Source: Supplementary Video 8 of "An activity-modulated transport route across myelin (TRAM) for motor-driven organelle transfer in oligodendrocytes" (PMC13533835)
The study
The authors image organelles in the cytoplasm-filled spaces of mouse oligodendrocytes and their myelin sheaths, in culture and in vivo, and test the effects of microtubule disruption, altered neuronal firing and loss of a motor protein. Peroxisomes serve as the example organelle.

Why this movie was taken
It belongs to the experiments on neuronal activity and concerns the cell body and the processes linking it to the sheaths. The cell appears to be in a living myelinating culture from embryonic mouse spinal cord, which also contains neurons. Green is mEos2-PTS1, a peroxisome label expressed in oligodendrocytes; grey/white is presumably tdTomato, which fills a tamoxifen-induced subset of oligodendrocytes. Such cultures were filmed untreated, with picrotoxin (raises firing) or with tetrodotoxin (blocks firing); the caption does not say which applies here. Single panel, 61 frames, one every 10 s; printed clock 00:00:00 to 00:10:00 (10 min). Scale bar 20 µm.

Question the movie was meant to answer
Do peroxisomes in the soma and processes change position over 10 min, and if so which ones, how far and in which direction relative to the cell body?

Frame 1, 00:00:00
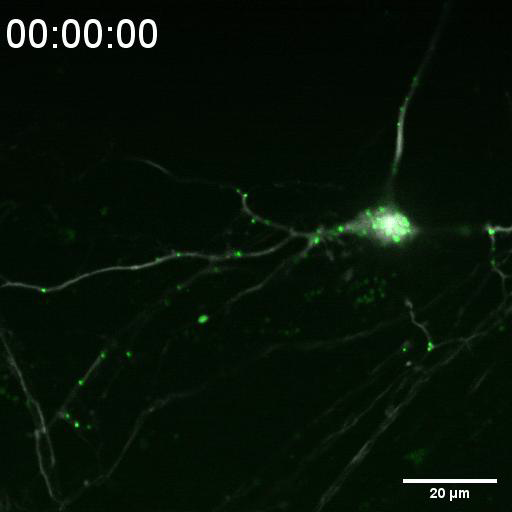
This oligodendrocyte supports distant myelin sheaths from one small cell body, so its organelles must be spread through long, thin processes. Peroxisomes, marked by mEos2-PTS1 imported into their matrix, break down very-long-chain fatty acids, make the ether-lipid precursors of plasmalogens abundant in myelin, and clear peroxide. In other cells they mostly jiggle in place, tethered or confined, while a minority make fast runs along microtubules, carried by kinesins and dynein (in cultured cells about 5% move that way, PMC5888202). The movie asks which behaviour prevails here; whether firing of the neighbouring axons is normal, raised or blocked is not stated.

At the start, the soma holds a dense crowd of peroxisomes, many resolved around its margin. A tapering stem process leads from it to a knot where a side process leaves and a few more sit, then about 4 µm on to a fork, itself empty, into an upper and a lower branch that carry single peroxisomes many micrometres apart. The cytoplasmic fill, presumably tdTomato, shows smooth, continuous processes, so the cell looks intact. Some peroxisomes lie at or near bends and junctions, possibly because traffic slows there, though one frame cannot tell parked from moving organelles. The dim clusters below the soma, lacking obvious fill, probably belong to other oligodendrocytes that express the peroxisome label but did not recombine for tdTomato.

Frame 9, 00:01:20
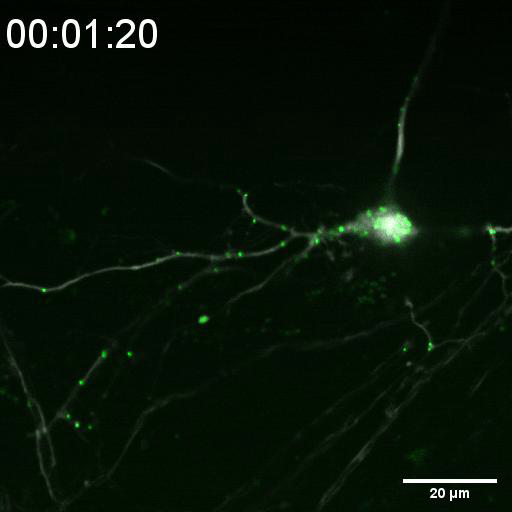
A few peroxisomes make directed runs while most hold position, the split known from other cells. One bright peroxisome becomes distinct in the stem about 6 µm on the soma side of the fork at 00:40, passes the knot by 01:00, reaches the fork at 01:10 and is about 4 µm along the lower branch at 01:20. If it is one organelle, it moves outward and accelerates from about 0.1 to 0.4 µm/s, above the 0.24 µm/s used elsewhere to mark microtubule-driven peroxisome movement (PMC5888202), though no motor is labelled here. Its supply came from the stem; an origin in the soma itself cannot be resolved.

Traffic also goes the other way. A dimmer peroxisome, on the upper branch from the start, creeps about 4 µm toward the fork after 00:30, at nearly 0.1 µm/s. In a deeper process running below the lower branch, whose link to this soma is not resolved, a faint peroxisome travels about 10 µm away from the soma and by 01:20 merges with a parked one, which looks brighter from then on. In the lower branch, a dim peroxisome parts from a parked neighbour between 00:10 and 00:30 and settles about 2.5 µm farther out.

The bright peroxisomes at the upper branch's bend and far along the lower branch barely shift, and soma peroxisomes rearrange without a clear net direction. The branches keep their shape, so these displacements are not process movement.

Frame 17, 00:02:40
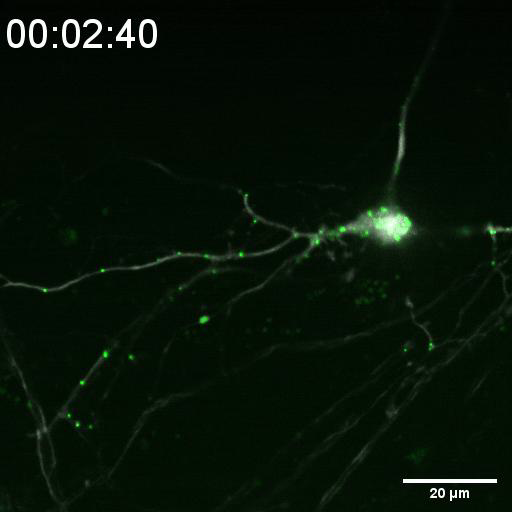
One peroxisome makes a sustained outward run, which supports the earlier reading of directed transport. The organelle that had just entered the lower branch passes at least two parked neighbours and ends about 39 µm farther along, an average near 0.5 µm/s. Its speed varies: about 0.4 µm/s at first, then, from 02:10 to 02:30, roughly 0.8 µm/s. Diffusion or process drift could hardly carry it so far in one direction, so a plus-end motor on outward-pointing microtubules is likely, though neither is labelled. As it goes by, the dim peroxisome on its path also leaves its site, and one settles about 4.5 µm farther out. The two overlap around 02:00, so they could have swapped identities; a shared pull or a bump is possible.

The upper-branch peroxisome reaches the fork at 01:40, continues about 2 µm into the stem by 02:00, then turns and is back at the fork by 02:30, where it pauses. A reversal within the stem, over a couple of micrometres, fits an organelle carrying both dynein and kinesin, or one changing between microtubules near the fork. The stem, upper-bend and most distal lower-branch peroxisomes stay put, and soma peroxisomes show no net outflow.

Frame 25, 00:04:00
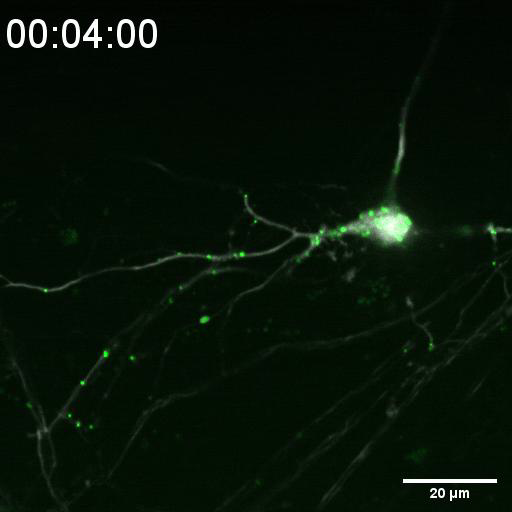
Two peroxisomes travel outward along the lower branch while most others hold position. The long-distance runner passes the parked peroxisome near the visible end of the branch and reaches the field edge around 03:30, about 22 µm in 50 s, so kinesin-like transport has probably carried it about 70 µm from the stem without lasting arrest.

The one at the fork was only pausing. It creeps into the lower branch at about 0.1 µm/s, then runs at roughly 0.25 µm/s and, by 03:50, reaches a parked peroxisome, where two lie side by side at 04:00. Stopping there suggests a local tether or obstacle, though the first runner got past. This organelle had come in along the upper branch and turned in the stem, so it has been moved from one branch to the other without visiting the soma. Peroxisomes can therefore be redistributed between branches locally, by switching motors or by following a microtubule that links them.

The soma's peroxisomes shift locally, one newly resolved on its stem-facing shoulder, without visibly feeding either run.

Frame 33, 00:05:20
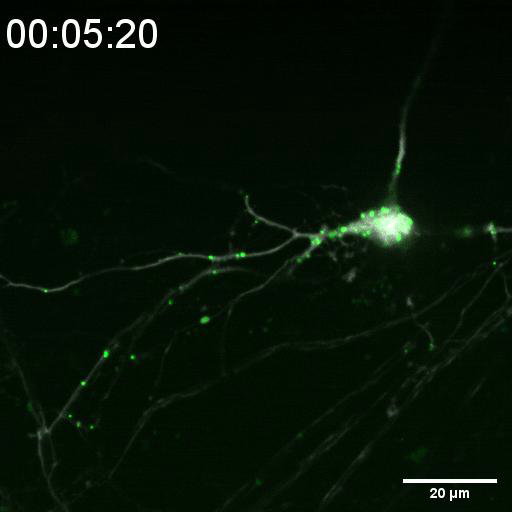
The cell's peroxisome traffic falls quiet: no organelle makes a long run along either branch over these 80 s, so directed transport here looks like rare, separate episodes rather than a steady flow. The second runner has not resumed. It and the parked peroxisome it reached remain side by side, about 1 to 1.5 µm apart, for some 90 s in all. That lasting arrest fits tethering or motor detachment better than a brief pause, though the two can no longer be told apart.

The upper-bend and distal peroxisomes again hold position. Those in the stem shuffle by a micrometre or so without passing the branch point, one becoming more compact, and one at the soma's lower margin becomes easier to resolve. In the process ascending from the soma, a single elongated signal resolves into two adjacent peroxisomes. Fission is possible, but two overlapping neighbours separating slightly, or a small focus change, explains it equally well.

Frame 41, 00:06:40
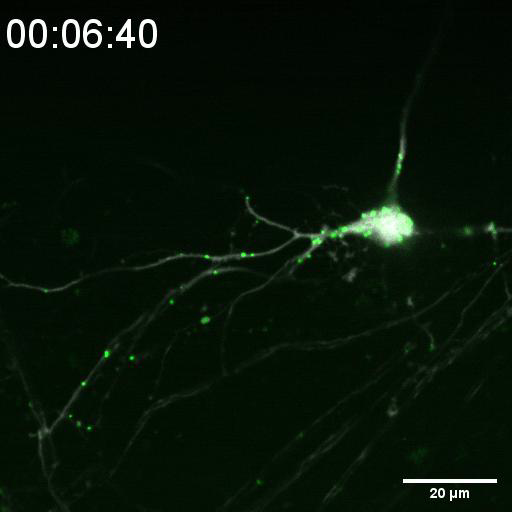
The side-by-side pair in the lower branch separates: one peroxisome stays fixed while its neighbour moves toward the soma. The fainter, which had lain on the outer side, overlaps the brighter at 05:30 and is about 3.5 µm on its soma side by 06:10. If they did not swap identities, that is 4–5 µm inward at roughly 0.1 µm/s. It then drifts back 1–1.5 µm outward by 06:40. So, for this one, the arrest I described as lasting was reversible. Slow, reversing motion suggests weak or competing dynein and kinesin pulling, though tethered diffusion or microtubule movement could contribute. The unmoved partner is probably anchored.

Farther out along this branch, a parked peroxisome shifts about 1 µm outward in the last 10 s, too little to call a run. In the ascending process, a third peroxisome becomes clear about 2 µm beyond the earlier two; outward movement, separation from a neighbour or refocusing could explain it. Soma peroxisomes rearrange locally, and those in the stem hold position, again without net export.

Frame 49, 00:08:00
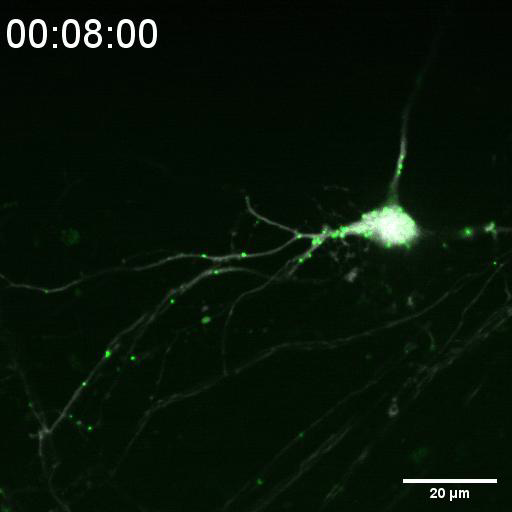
Two peroxisomes run in opposite directions relative to the soma, in different processes, so the cell is not in a single inward or outward phase. In the lower branch, the organelle that separated from its anchored neighbour makes a clear inward run, which favours motor engagement over tethered diffusion as the cause of its hesitant start. It covers about 11 µm from 06:40 to 07:30, averaging 0.2 µm/s with a slower middle stretch and a peak near 0.35 µm/s. Dynein on outward-pointing microtubules is the likely driver, though neither is labelled. It stops at the fork and stays through 08:00. If it is the second runner, it has gone out, paused and returned to about where it began, for almost no net delivery.

Over the same 50 s, a peroxisome leaves the small group in the process ascending from the soma and moves about 10 µm outward, also near 0.2 µm/s, peaking near 0.3, before it fades as the process leaves focus. Three others remain behind, so the group both holds peroxisomes and releases one.

The anchored neighbour stays fixed; the next peroxisome out shifts another micrometre or so outward around 07:20 to 07:30. The upper-bend peroxisome fades while one in the process on the soma's opposite side sharpens, probably a slight focus change, which also makes small soma rearrangements unreliable.

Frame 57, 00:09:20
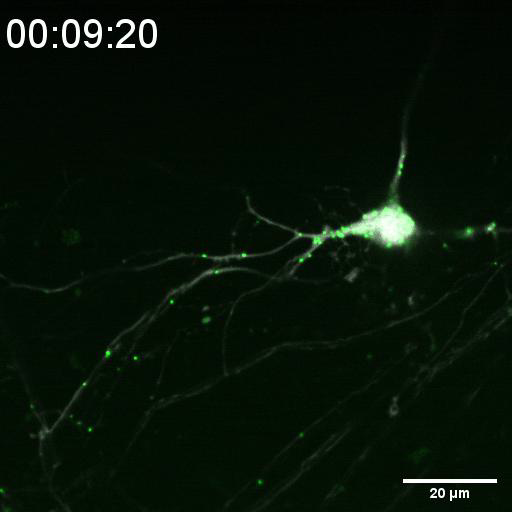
The cell's long-range peroxisome traffic falls quiet again, and no organelle makes a clear run along the visible processes over these 80 s. The peroxisome that returned to the branch point has stayed there since about 07:30, nearly two minutes, without continuing toward the soma or heading out again. Motor detachment, a local tether or balanced opposing motors could hold it. This cell's earlier paused organelle did move off again, so the arrest need not be permanent.

The anchored former neighbour and the next peroxisome out hold position. In the stem, a crowded group loosens into more separate peroxisomes, with shifts of about a micrometre that look like local jostling and deliver nothing past the branch point. The outermost peroxisome in the ascending process, one at the soma's lower margin and the one near the lower branch's visible end become less distinct; none is seen travelling away, and slight focus change could explain this.

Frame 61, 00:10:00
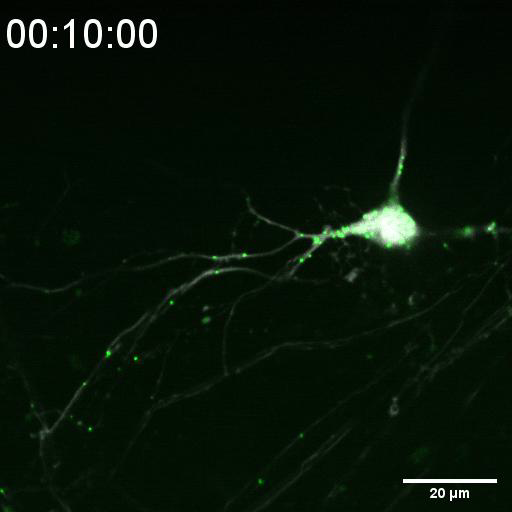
A peroxisome that has looked parked for about two minutes makes a brief inward step back to an earlier site. The organelle beyond the anchored former neighbour on the lower branch shifts about 2 µm toward the soma between 09:40 and 09:50, at least 0.2 µm/s, then stops close to where it sat until about 06:20, before two outward shifts of about a micrometre each. Its fixed neighbour serves as a reference, ruling out drift of the whole branch. Shuttling between nearby sites, with no net travel, suggests short dynein and kinesin bouts around a preferred place; a microtubule it is attached to sliding back and forth could also do this.

The peroxisome at the fork is still held after about two and a half minutes. One at the soma's lower margin becomes clear again, supporting focus change over loss, while the outermost one in the ascending process stays in place but no brighter.

Over ten minutes, most peroxisomes jostled or stayed put, while a few moved in both directions, one outward for about 70 µm and another about 10 µm outward in the ascending process. No sustained export from the soma was visible; without the firing condition, this cell cannot show whether activity sets that balance.

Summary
The oligodendrocyte keeps a dense peroxisome pool in its soma and holds others at scattered sites in its processes, where they could serve local lipid metabolism and peroxide clearance. Most stayed put or jostled within about a micrometre. A few made directed runs, probably using kinesin and dynein on microtubules, though neither motors nor tracks are labelled.

From about 00:40 to 03:30, one apparent runner left the stem, passed the fork and travelled about 70 µm outward, averaging 0.4–0.5 µm/s and passing parked neighbours. A second came inward along the upper branch, turned around in the stem by 02:10, paused at the fork, then crept into the lower branch and stopped beside a parked peroxisome by 03:50. After 05:30, one of that pair moved inward, reaching the fork at 07:30 and staying there to the end. Meanwhile, from 06:40 to 07:30, another ran about 10 µm outward in the process ascending from the soma. Between 09:40 and 09:50, one stepped about 2 µm inward, back to an earlier site. Quiet intervals, such as 04:00–05:20, separated these episodes. Shifting focus brightened the soma and dimmed distant processes, so changes in peroxisome number are unreliable.

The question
Partly answered. Peroxisomes do change position, but long moves are few. One moved about 70 µm outward from the stem through the lower branch (00:40–03:30). A second moved about 9 µm inward from the upper branch into the stem (00:30–02:00), then outward along the lower branch to a parked neighbour (02:30–03:50), and one of that pair later moved about 15 µm inward overall (05:30–07:30). One moved about 10 µm outward in the ascending process (06:40–07:30), and a faint one moved about 10 µm away from the soma in a deeper process that may belong to another cell (00:10–01:20). Others shifted 2–5 µm. Most stem peroxisomes shuffled by about a micrometre, and the upper-bend and most distal ones held position. Soma peroxisomes rearranged locally without visible sustained export, although crowding and focus change could hide departures. Identities are inferred across 10 s gaps, and the unstated firing condition prevents conclusions about activity.

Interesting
The fork repeatedly held or redirected travelling peroxisomes: one turned just inside it and paused there around 02:30, changing from the upper to the lower branch, and one was held from 07:30 to 10:00. Microtubule crossings or local anchors could make it a sorting site. Confidence is moderate for the turn and pauses, low for the cause. Mapping pauses against labelled microtubules in many cells, then severing tracks locally, would test this.

One peroxisome stopped beside a parked neighbour, and one of the pair later travelled inward, whereas the first runner passed that site. This could reflect a shared docking site, organelle contact or different motor loads. Confidence is low because identities could have swapped. Photoconverting single mEos2-labelled peroxisomes and filming faster alongside ER and mitochondria would distinguish these.

One lower-branch peroxisome shifted about 2 µm outward in two steps and later returned to its first site, while its neighbour stayed fixed. Parking may therefore mean a preferred place that the organelle leaves and regains, rather than a rigid anchor. Confidence is moderate for the movement, low for the function. Hours-long tracking, with dynein or kinesin inhibited, would test this.

